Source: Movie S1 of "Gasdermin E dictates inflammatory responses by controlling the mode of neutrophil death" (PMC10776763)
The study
Neutrophils die within about a day even without any stimulus. The authors ask what Gasdermin E (GSDME), a protein that can form pores in the plasma membrane once it is cleaved, does in this spontaneous death, comparing neutrophils from wild-type and Gsdme knockout mice.

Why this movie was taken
It is the wild-type recording; a companion movie shows knockout cells. Neutrophils, purified from mouse bone marrow according to the main text, sit in a glass-bottomed dish in medium with serum at 37 °C and 5% CO2, with no death-inducing treatment. Single panel: brightfield (grey) overlaid with Annexin V (green, binds phosphatidylserine exposed on the cell surface) and propidium iodide (red, stains nucleic acid in cells whose membrane lets it in). 60x oil objective, one image every 5 min, stated as 15 h; the file's 193 frames would make about 16 h, so the exact length is unsure. No clock is printed. Scale bar 15 µm.

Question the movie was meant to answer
How do the shape, size and dye staining of individual wild-type neutrophils change over time in culture?

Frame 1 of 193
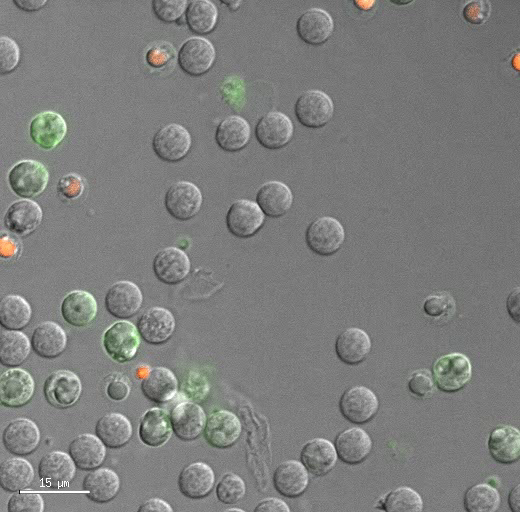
Neutrophils are short-lived granulocytes that carry their own death programme, and these bone marrow cells have been left to run it with no added trigger. In the body, ageing neutrophils are normally cleared by macrophages; in a purified culture, corpses should largely persist, so later stages can be followed. From other work, caspase-3 activation promotes phosphatidylserine exposure, which Annexin V detects, while the plasma membrane can still exclude propidium iodide. Caspase-3 can also cleave GSDME, freeing a fragment that forms membrane pores (PMC7595122). The experiment asks whether dying cells stay sealed and shrink, or swell and become leaky; GSDME activity itself is not imaged.

The population is already unsynchronised. Most neutrophils are intact: round, about 8 µm across, granular and negative for both dyes. A minority bind Annexin V but exclude propidium iodide, so they have exposed phosphatidylserine before gross permeabilisation; several have a coarse, vacuole-like interior. A few have propidium iodide-stained, condensed remnants about 4–5 µm across, some inside a faint pale envelope, probably a ballooned membrane around a collapsed cell body, and a few similar small remnants are still unstained. These cells died before filming, perhaps partly from isolation stress, so their route to death cannot be read here. The round, unstained cells are the ones to follow.

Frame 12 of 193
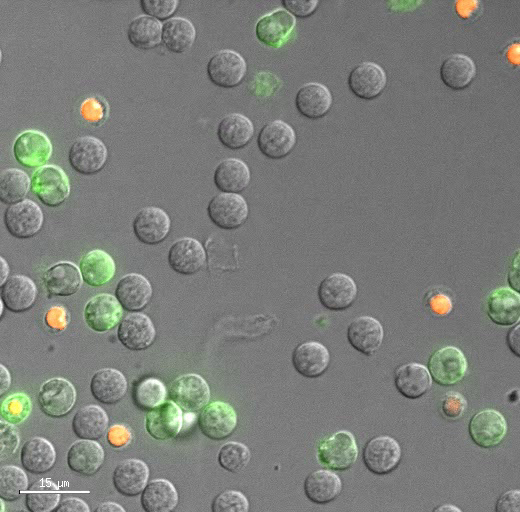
The dying neutrophils pass through separable stages over these 55 min, while most neighbours stay round and unstained. One coarse-textured, unstained cell becomes visibly Annexin V-positive within about 10 min and brightens, yet still excludes propidium iodide, so phosphatidylserine exposure clearly precedes gross leakage here. Already positive cells also brighten without leaking, some up to fourfold; since they do so together from the first frames, Annexin V was probably still equilibrating, and the rise need not mean faster exposure.

Other cells bleb vigorously, then appear round again without Annexin V. Blebbing reflects actomyosin contraction and, brief as it is here, need not mark committed death; caspase-cleaved ROCK1 can drive it (PMC8087448), but so can motility or stress.

An Annexin V-positive cell with a clear periphery around a compact core swells slightly, to about 9 µm; at its position there is now a smaller cell with a propidium iodide-positive core, probably the same cell after rupture. That would fit pore-driven lysis, but cannot identify GSDME.

The small collapsed remnants that were unstained at the start take up propidium iodide only gradually, so collapse can precede detectable nuclear staining, unless this dye too was still equilibrating.

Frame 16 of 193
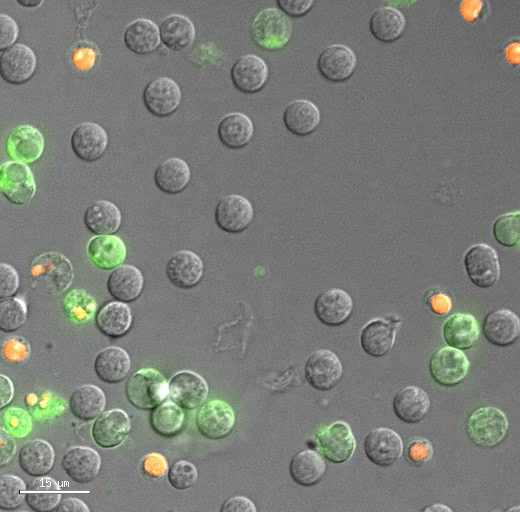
Several neutrophils lose membrane integrity within these 20 min, with two different endings. One weakly Annexin V-positive cell stops blebbing, rounds up and balloons within about 10 min into a pale ghost roughly 10 µm across. Propidium iodide is barely detectable in its nucleus at first, then brightens over the next 10 min. Water influx and loss of cytoplasm probably produce the pale swelling, as pore-driven lysis would, though GSDME is not identified here.

Two other Annexin V-positive cells crumple instead. In one, crumpling visibly precedes propidium iodide by a frame, which strengthens the earlier view that collapse can come first. The other collapses and stains within a single 5-min interval. Both contain separate, rounded nuclear masses, either condensed lobes or fragments. Annexin V on such debris may also mark internal membranes once the cell is open.

Phosphatidylserine exposure does not set a fixed countdown: many Annexin V-positive cells remain sealed, including one that has rounded and swollen slightly. Most unstained neighbours look unchanged.

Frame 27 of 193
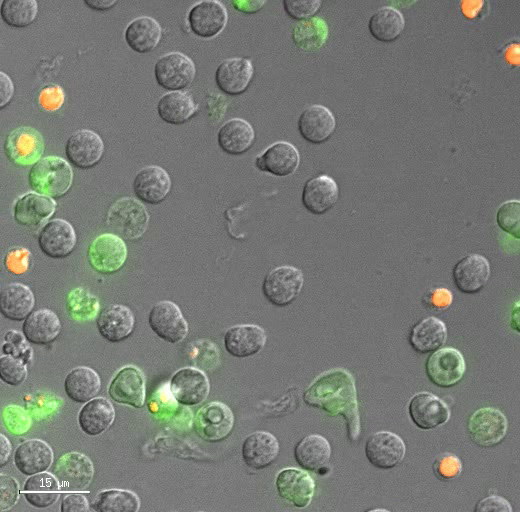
Annexin V-positive neutrophils keep losing membrane integrity, again without one fixed body shape. One sealed, round cell takes up propidium iodide faintly, then strongly in its nucleus over about 20 min, yet stays round at roughly 8 µm, so leakage does not require immediate collapse. In the cluster, one cell becomes a pale ghost with separate stained nuclear masses, while its smooth neighbour crumples and stains between frames 18 and 20. Uneven pore opening, water influx and cytoskeletal breakdown could produce these different endings.

The earlier ghost loses its propidium iodide signal within 10 min but persists as a pale envelope, so its nuclear material has probably escaped or dispersed. Weak staining alone therefore cannot prove a cell is sealed.

Another neutrophil, apparently unstained at the start, becomes irregular, binds Annexin V and extends a long process, then flattens with a tail while excluding propidium iodide. Cytoskeletal remodelling probably drives this. A brightly Annexin V-positive cell remains sealed throughout these 55 min.

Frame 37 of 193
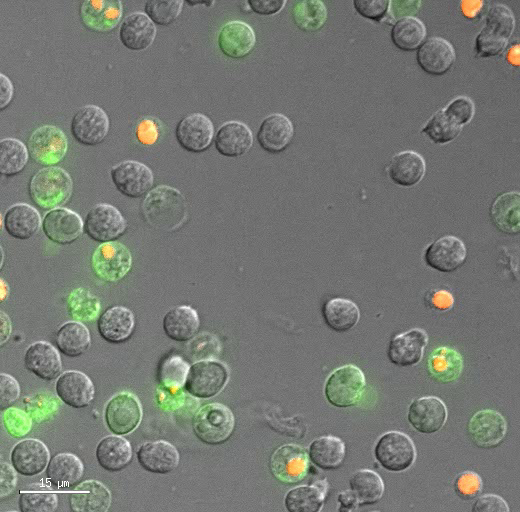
At least four more Annexin V-positive neutrophils become leaky, and several of them remodel before propidium iodide reaches the nucleus. The brightly positive, long-sealed cell loses its smooth look and becomes coarser and slightly larger over 10–15 min. Propidium iodide then stains a compact, off-centre nuclear mass between frames 30 and 32, and the cell stays round. A crumpled cell likewise rounds out and clears by frame 32 and stains by frame 33. Ion and water entry through small or transient membrane lesions, plus a failing cortex, could explain swelling before obvious dye entry. A third cell shrinks slightly instead as it stains. A fourth, touching the already leaky round cell, has been pale since about frame 28 yet shows only faint, scattered propidium iodide from about frame 36, so its contents changed some 40 min before detectable staining and it never shows a compact stained nucleus.

The tailed cell retracts, sheds or extrudes an Annexin V-positive bleb, and rounds up still sealed; two other irregular positive cells also round. Distortion is therefore a reversible stage, not necessarily collapse.

In the already leaky round cell, nuclear staining fades and spreads over about 50 min, probably as chromatin disperses or DNA is lost. A pale ghost enlarges and empties further. Most unstained neighbours remain intact, many still changing shape.

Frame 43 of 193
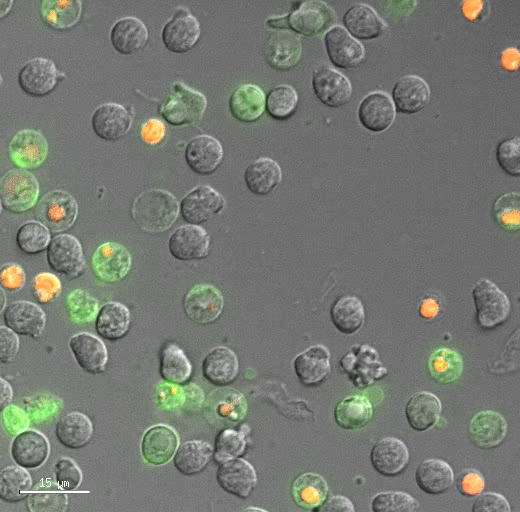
Three more Annexin V-positive neutrophils become leaky, and one shows its contents changing before its nucleus stains. Its smooth cytoplasm clears between frames 40 and 41, exposing a compact round nucleus; faint propidium iodide follows by frame 42 and brightens by frame 43. The cell enlarges only slightly, so losing soluble cytoplasm or dilution by water probably explains the clearing better than large-scale ballooning. This fits membrane pores that widen or multiply, or final rupture, but does not identify GSDME. A vacuolated cell beside the cluster also turns pale and reveals separate stained nuclear masses, while another stains off-centre yet remains round.

One initially unstained neutrophil becomes Annexin V-positive over about 10 min, develops a vacuole-like interior, then flattens into an angular shape with thin processes while excluding propidium iodide. This repeats the tailed stage seen earlier. In contrast, another cell blebs into many lobes without Annexin V, so vigorous cortical contraction can occur without detectable phosphatidylserine exposure. The earlier tailed cell remains sealed.

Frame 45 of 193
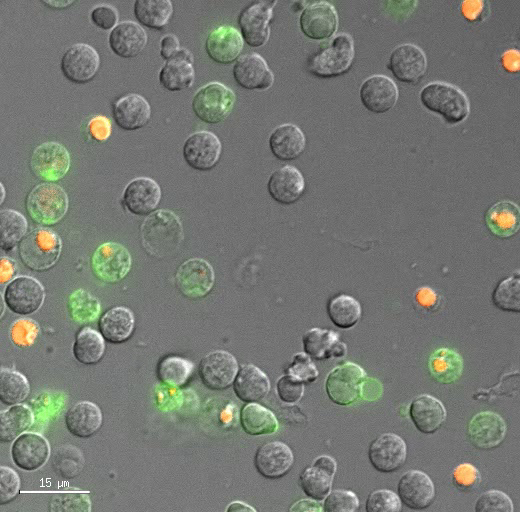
The Annexin V-positive neutrophils mostly reshape over these 10 min, and I can follow no clear new nuclear propidium iodide entry. The angular cell with thin processes withdraws them, becomes teardrop-like and rounds to about 9 µm while excluding the dye. The tailed cell near it also appears to round. Repeated distortion and rounding suggest that their cytoskeleton can still remodel, or that tension is released as the cortex fails. The positive cell carrying a bleb enlarges between frames 44 and 45, its interior coarsens and its bleb expands to about 4–5 µm, so water entry or a weakening cortex may precede gross leakage here too.

In the recently cleared cell, nuclear propidium iodide brightens and the mass shifts toward the edge, with little further swelling. The pale ghost in the cluster is pushed by motile neighbours that crawl over it; its stained nuclear material persists, and its envelope blurs as it slips out of focus, so nothing shows that it has broken. Two lobed, blebbing cells remain Annexin V-negative.

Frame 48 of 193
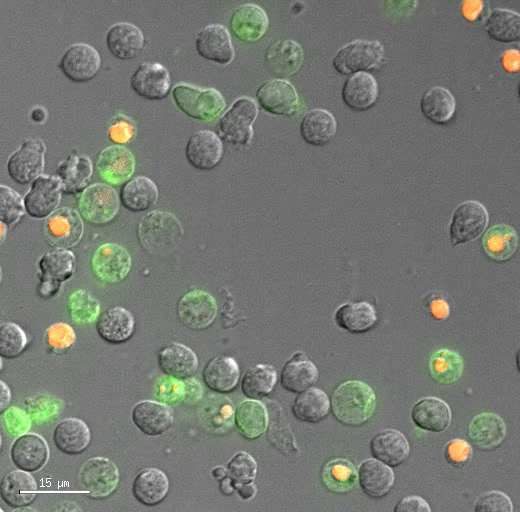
Annexin V-positive neutrophils continue to swell and distort over these 15 min without gross leakage marking each change. The cell with the expanding bleb becomes a single, smooth sphere of about 9.5 µm between frames 45 and 46 and still excludes propidium iodide at frame 48. The bleb probably merged back as the cortex slackened; added water may also contribute, because pinching off would not readily explain the larger body. Sealed swelling therefore lasts at least 10 min here.

A vacuolated, Annexin V-positive neutrophil becomes oval, then teardrop-shaped, then about 11 µm long, repeating the tailed stage while sealed. Among the Annexin V-bright debris, a cell that briefly lay over an old corpse moves off and uncovers it again, so no new collapse happens there.

A positive cell entering from the edge has a compact, stained nucleus, but its leakage cannot be timed. Annexin V-negative blebbing continues: one round neutrophil probably becomes lobed, while earlier lobed cells appear to round up.

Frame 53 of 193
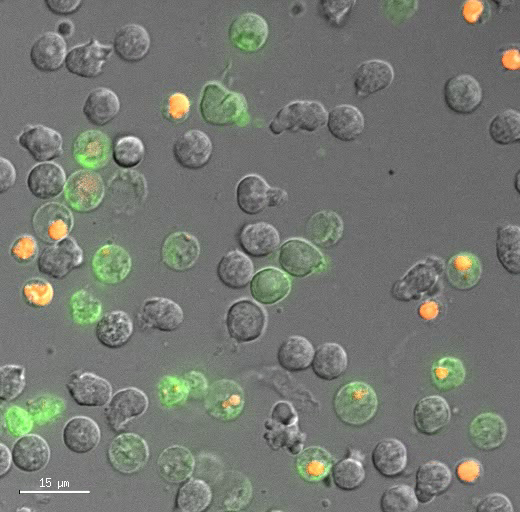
The swollen, Annexin V-positive neutrophil now loses its barrier to propidium iodide, linking swelling to later leakage in one cell. It stays about 9.5 µm across and visibly dye-free through frame 50; an off-centre mass stains faintly by frame 51 and more clearly by frame 53, with no obvious further swelling. Swelling thus precedes nuclear staining by roughly 25 min. Small or intermittent lesions could admit ions and water before damage lets in enough dye, which fits pore-driven lysis without identifying GSDME. The small propidium iodide spot at the edge of another round, Annexin V-positive cell is not a new leak: this is the ghost that leaked in the cluster in the second hour and has since drifted free, and the spot is probably the last of its nuclear material.

The sealed, teardrop-shaped neutrophil broadens into an angular body with an Annexin V-positive bleb, so its cortex is still remodelling or giving way unevenly. One unstained neutrophil stays multilobed throughout these 25 min, showing that blebbing without detectable phosphatidylserine exposure can be sustained.

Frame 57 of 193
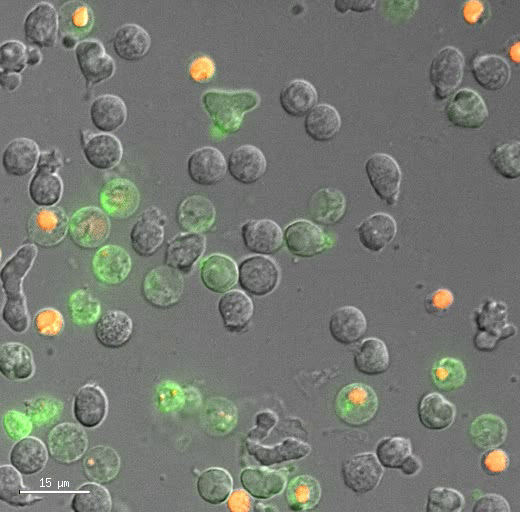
Leaked neutrophils now separate into those that hold a compact nucleus and those that lose it. In the swollen cell that had just become leaky, the propidium iodide-stained nuclear mass brightens over these 20 min while the body stays near 9.5 µm, so continued dye entry needs no further visible swelling. In the Annexin V-positive debris cell nearby, the separate nuclear masses shrink and fade, probably as chromatin disperses or DNA escapes. The drifting ghost loses its last propidium iodide spot by frame 55 yet keeps a round, Annexin V-positive outline, so an old leaked cell can now pass for a sealed one.

New phosphatidylserine exposure continues: one previously unstained neutrophil binds Annexin V weakly from about frame 54, then strengthens, coarsens and turns angular without nuclear dye. The sealed, angular cell loses its thin process and becomes three-cornered, so it has still not rounded up. In contrast, an Annexin V-negative neutrophil stretches to roughly 18 µm, probably by active actin-driven migration.

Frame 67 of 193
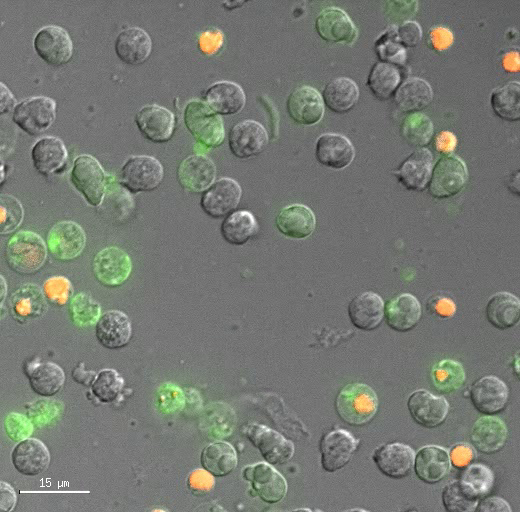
The sealed, three-cornered neutrophil shows that late remodelling can shed membrane. It extends a thick process by frame 58, which thins by frame 62 and is only tethered to the body at frames 64–65. By frame 66 an Annexin V-positive strand lies separate, while the body shortens to an oval that still excludes propidium iodide. The break was probably traction or adhesion tearing a weakened process, and the membrane must have resealed quickly.

Another neutrophil fails abruptly. A pale, dye-free cell with a round, compact core at frame 64 is probably the one crumpled around a stained nucleus at frame 65. Core condensation and cytoplasmic clearing thus seem to precede rapid lysis here.

Phosphatidylserine exposure outpaces leakage: one cell of an unstained pair becomes weakly Annexin V-positive between frames 60 and 62, then stays round and sealed, and several more smooth, weakly positive cells are present by frame 67. Among earlier leaked cells, one loses most of its diffuse nuclear propidium iodide, while the swollen one keeps a compact stained nucleus at 9.5 µm.

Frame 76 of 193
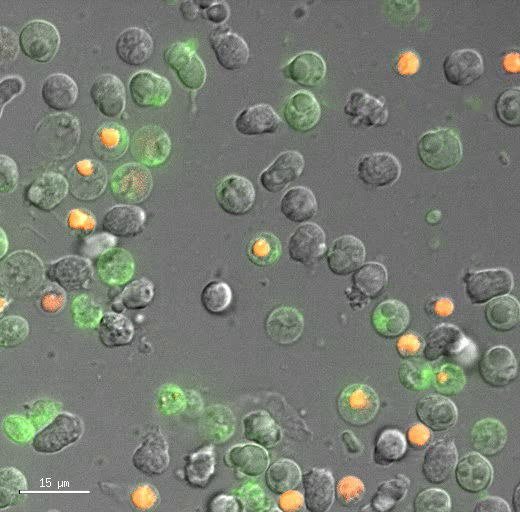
An Annexin V-positive neutrophil shows clearing and leakage as a directly followed, rapid sequence. It is oval and dye-free at frame 69, then pale around a compact round core at frame 70. Propidium iodide faintly stains that core at frame 71 and brightens by frame 73. The body shrinks slightly, from about 8 to 7 µm, so soluble contents can apparently escape without ballooning; this fits pores or another membrane lesion.

The shed Annexin V-positive strand probably shortens over about 20 min into a round vesicle roughly 3 µm across. Surface tension and loss of cytoskeletal support would favour rounding if its membrane had resealed.

Other positive neutrophils remain sealed. One coarsens and brightens, another stays smooth and round, and a bleb-bearing cell extends a thin tail. A weakly positive, teardrop-shaped cell rounds to about 9.5 µm, again showing reversible distortion before leakage. Several unstained cells bleb into many lobes, so vigorous contraction continues without detectable phosphatidylserine exposure.

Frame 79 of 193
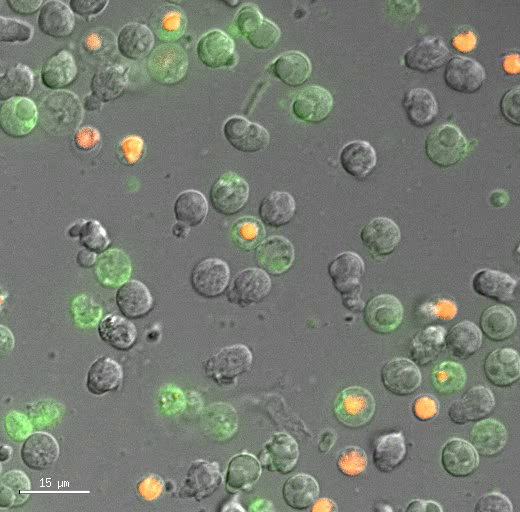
The unstained neutrophils remain motile and probably jostle the loosely attached corpses, scattering the leaky cluster over these 15 min. Elongated and blebbing cells squeeze past it as several stained corpses move away, while the lower Annexin V-positive debris hardly moves. This argues against whole-field drift, although local fluid flow could contribute.

One leaked cell in the cluster keeps a compact propidium iodide-stained nucleus through frame 77; that signal then dims within 10 min inside a persisting pale envelope. Chromatin dispersal or DNA loss probably explains it, though focus may contribute, so a compact nucleus can be a temporary stage.

The bleb-bearing, Annexin V-positive cell loses its tail between frames 76 and 77, and a separate strand about 8 µm long appears nearby. If this is the tail, membrane shedding has recurred, again without nuclear dye entry. The earlier vesicle drifts freely, confirming its detachment. I can follow no clear new nuclear propidium iodide entry.

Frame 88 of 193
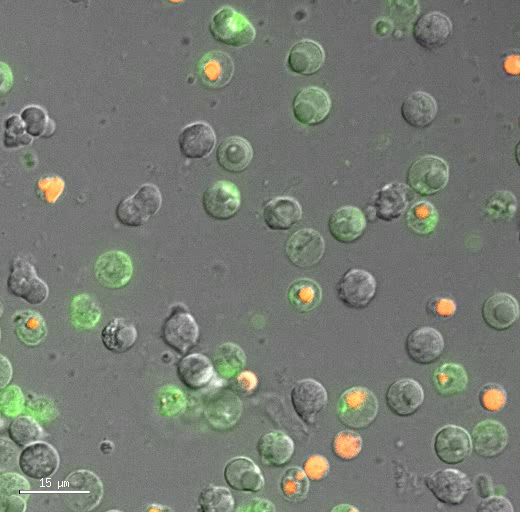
Annexin V-positive neutrophils cross from sealed to leaky by both gradual and abrupt changes. One round cell with an obvious compact core binds more Annexin V on one side by frames 83–84 while still sealed at about 8.5 µm. By frame 85 its cytoplasm has cleared around a dark core with the first traces of propidium iodide, and the nucleus is plainly stained by frame 86–87. It ends near 7 µm, so net volume loss can accompany leakage.

A second, weakly positive cell with a compact core is round and sealed at frame 84 but crumpled around two stained masses at frame 85, a single interval; by frames 87–88 it reopens into a pale oval holding separate nuclear masses. Crumpling can therefore be transient even after lysis, perhaps as water enters or the cortex lets go.

In contrast, a multilobed, vacuolated Annexin V-positive cell rounds to about 8 µm by frame 85 while sealed, so blebs can resolve after phosphatidylserine exposure.

An unstained neutrophil seems to tow a stained corpse and an Annexin V-positive cell, supporting jostling by live cells; engulfment is not visible.

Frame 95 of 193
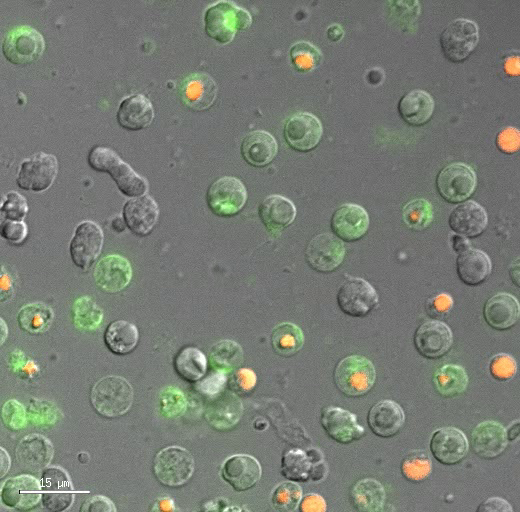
One neutrophil now starts nuclear remodelling and phosphatidylserine exposure together. It begins round and granular with Annexin V barely above background; a rounded core emerges by about frame 89–90 and is sharp by frame 93–95, while weak Annexin V binding climbs steadily over the same 35 min. Its multilobed nucleus has probably condensed into a compact mass, although rotation or clearing of the cytoplasm could also expose it. A shared upstream step, such as caspase activation, would explain the coupling, but is not imaged.

At the other end of the sequence, a weakly Annexin V-positive cell with such a core stays sealed through frame 91, then has a propidium iodide-stained nucleus by frame 93. It shrinks from about 8 to 7 µm, another example of leakage with net volume loss rather than ballooning.

Between these stages, one previously unstained cell becomes weakly Annexin V-positive with a brighter tuft at its edge, perhaps a retracting process. A vacuolated positive cell, displaced beside a motile neighbour, becomes jagged by frame 95 without nuclear dye. Unstained cells still elongate and bleb, so the culture remains unsynchronised.

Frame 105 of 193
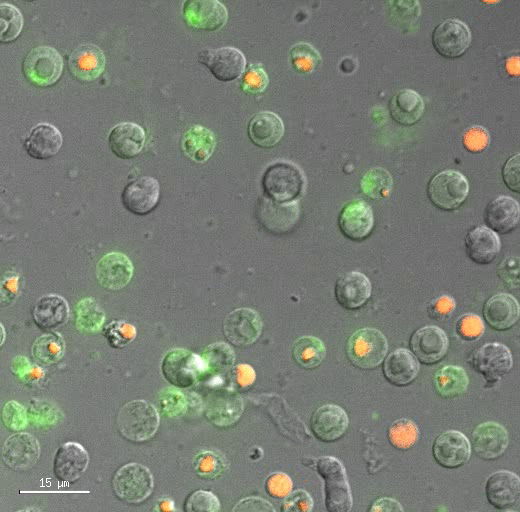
Annexin V-positive neutrophils can round up before their nuclei become visibly compact, and compact-core cells then fail abruptly. The jagged cell becomes round within 10–15 min and smooth by frame 103. It shows a rounded core at about 8 µm while excluding propidium iodide. A blebbing cell with little Annexin V likewise rounds and exposes a core by frame 105, supporting nuclear condensation before leakage.

Two Annexin V-positive cells with such cores are intact and dye-free at frame 103 and have collapsed by frame 104, a single interval. One shrinks from about 8.5 to 6 µm around a strongly stained nucleus. The other crumples, with only small, faint propidium iodide spots, perhaps nuclear fragments. Neither balloons visibly, though a brief swelling could fall between images.

A third neutrophil departs from the usual order. It already has a large compact core beside a granular crescent at frame 98, with Annexin V at background; its cytoplasm clears at frame 99, still dye-free, and by frame 100 it is crumpled around a propidium iodide-stained nucleus, with little Annexin V even later. The condensed core argues against simple necrosis, so phosphatidylserine exposure was probably too weak or too brief to detect.

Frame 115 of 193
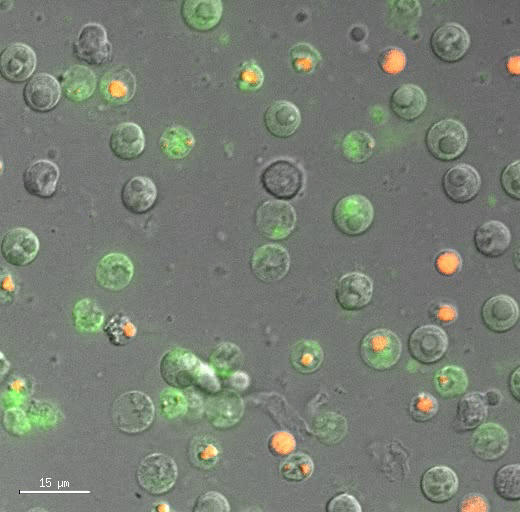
Sealed neutrophils continue to fail abruptly, and not all of them keep a nucleus that propidium iodide can report. Two weakly to moderately Annexin V-positive cells lose their crisp, refractile bodies, one by frame 106 and the other between frames 107 and 108. A third, which had a compact core, is a pale ghost of about 9 µm by frame 106. All three stay pale or mottled without a visible stained nucleus. They have probably lysed: holes that release cytoplasm should admit the much smaller propidium iodide, so DNA may have dispersed or escaped between images. Counting stained nuclei could therefore miss some deaths.

A fourth neutrophil, round and nearly Annexin V-negative at frame 105, clears around a core at frame 106 and is crumpled and stained by frame 107, another example of leakage without an obvious phosphatidylserine stage.

Other cells are still preparing. One lobed neutrophil rounds by frame 110 and shows a compact core by frames 112–115 while its Annexin V stays at background; another core-bearing cell becomes weakly Annexin V-positive over the same time, so the order of the two steps varies. A bright Annexin V-positive cell rounds to about 8.5 µm around such a core, still sealed. Several compact-core neighbours stay dye-free for all 50 min, so nuclear compaction does not make rupture imminent.

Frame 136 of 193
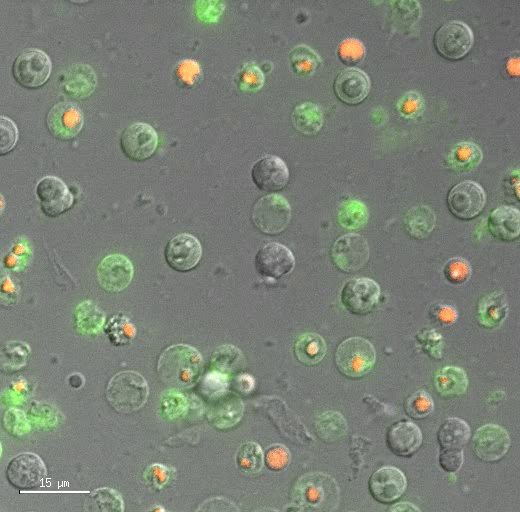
The compact-core neutrophils now reach the end of their delay, and most fail by shrinking rather than ballooning. Three large, dye-free cells with such cores become smaller, irregular corpses with propidium iodide-stained nuclei, each within one or two images: between frames 115 and 116, between 119 and 121, and between 133 and 134. A lobed, weakly Annexin V-positive cell crumples around two stained masses between frames 125 and 129, so a single rounded core is not required.

Two cells balloon instead. One in the cluster becomes a pale sphere of nearly 10 µm by frame 119 with dye-free nuclear masses, which stain faintly from about frame 125 and clearly by frame 128–129. The other, round with a compact core, expands from about 8.5 to 10.5 µm between frames 127 and 128; its core stays dye-free, then stains at frames 131–132. Rupture with poor dye access to packed DNA, or small early lesions, could explain delays of 15–30 min.

A core-bearing cell with almost no Annexin V instead crumples between frames 118 and 119 without clear nuclear staining, and binds Annexin V only afterwards, again suggesting that some deaths escape propidium iodide counting. Unstained neighbours still bleb heavily and round up again, so the culture remains asynchronous.

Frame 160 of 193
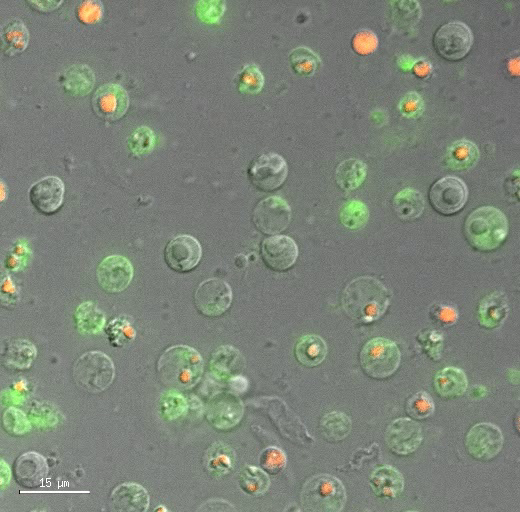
The neutrophils still fail by two contrasting routes, and few freely blebbing cells remain by the end of these two hours. A vacuolated, weakly Annexin V-positive cell balloons from about 8.5 to just over 10 µm in the single interval between frames 146 and 147, leaving a pale body around a compact, dye-free core; propidium iodide reaches that core at frame 150 and stains it clearly by frame 152. Water influx through membrane lesions fits this sequence, without identifying GSDME, and the burst-like step shows why slower imaging could miss ballooning.

Two core-bearing cells instead shrink and stain within one interval each, at frames 145–146 and 147–148; one probably ends as a corpse of about 4.5 µm beside an Annexin V-bright bleb. Another crumples between frames 143 and 144 to about 6 µm, and from frame 145 shows only tiny propidium iodide specks.

One granular, weakly stained neutrophil shows a compact core by frame 140, binds a little more Annexin V while keeping that core through frame 155, then turns pale and mottled at frame 156 without propidium iodide. It probably lysed and lost or dispersed its DNA.

A lobed, Annexin V-positive cell rounds by frame 144, reaches about 9.4 µm and remains without nuclear dye, so distortion is again reversible.

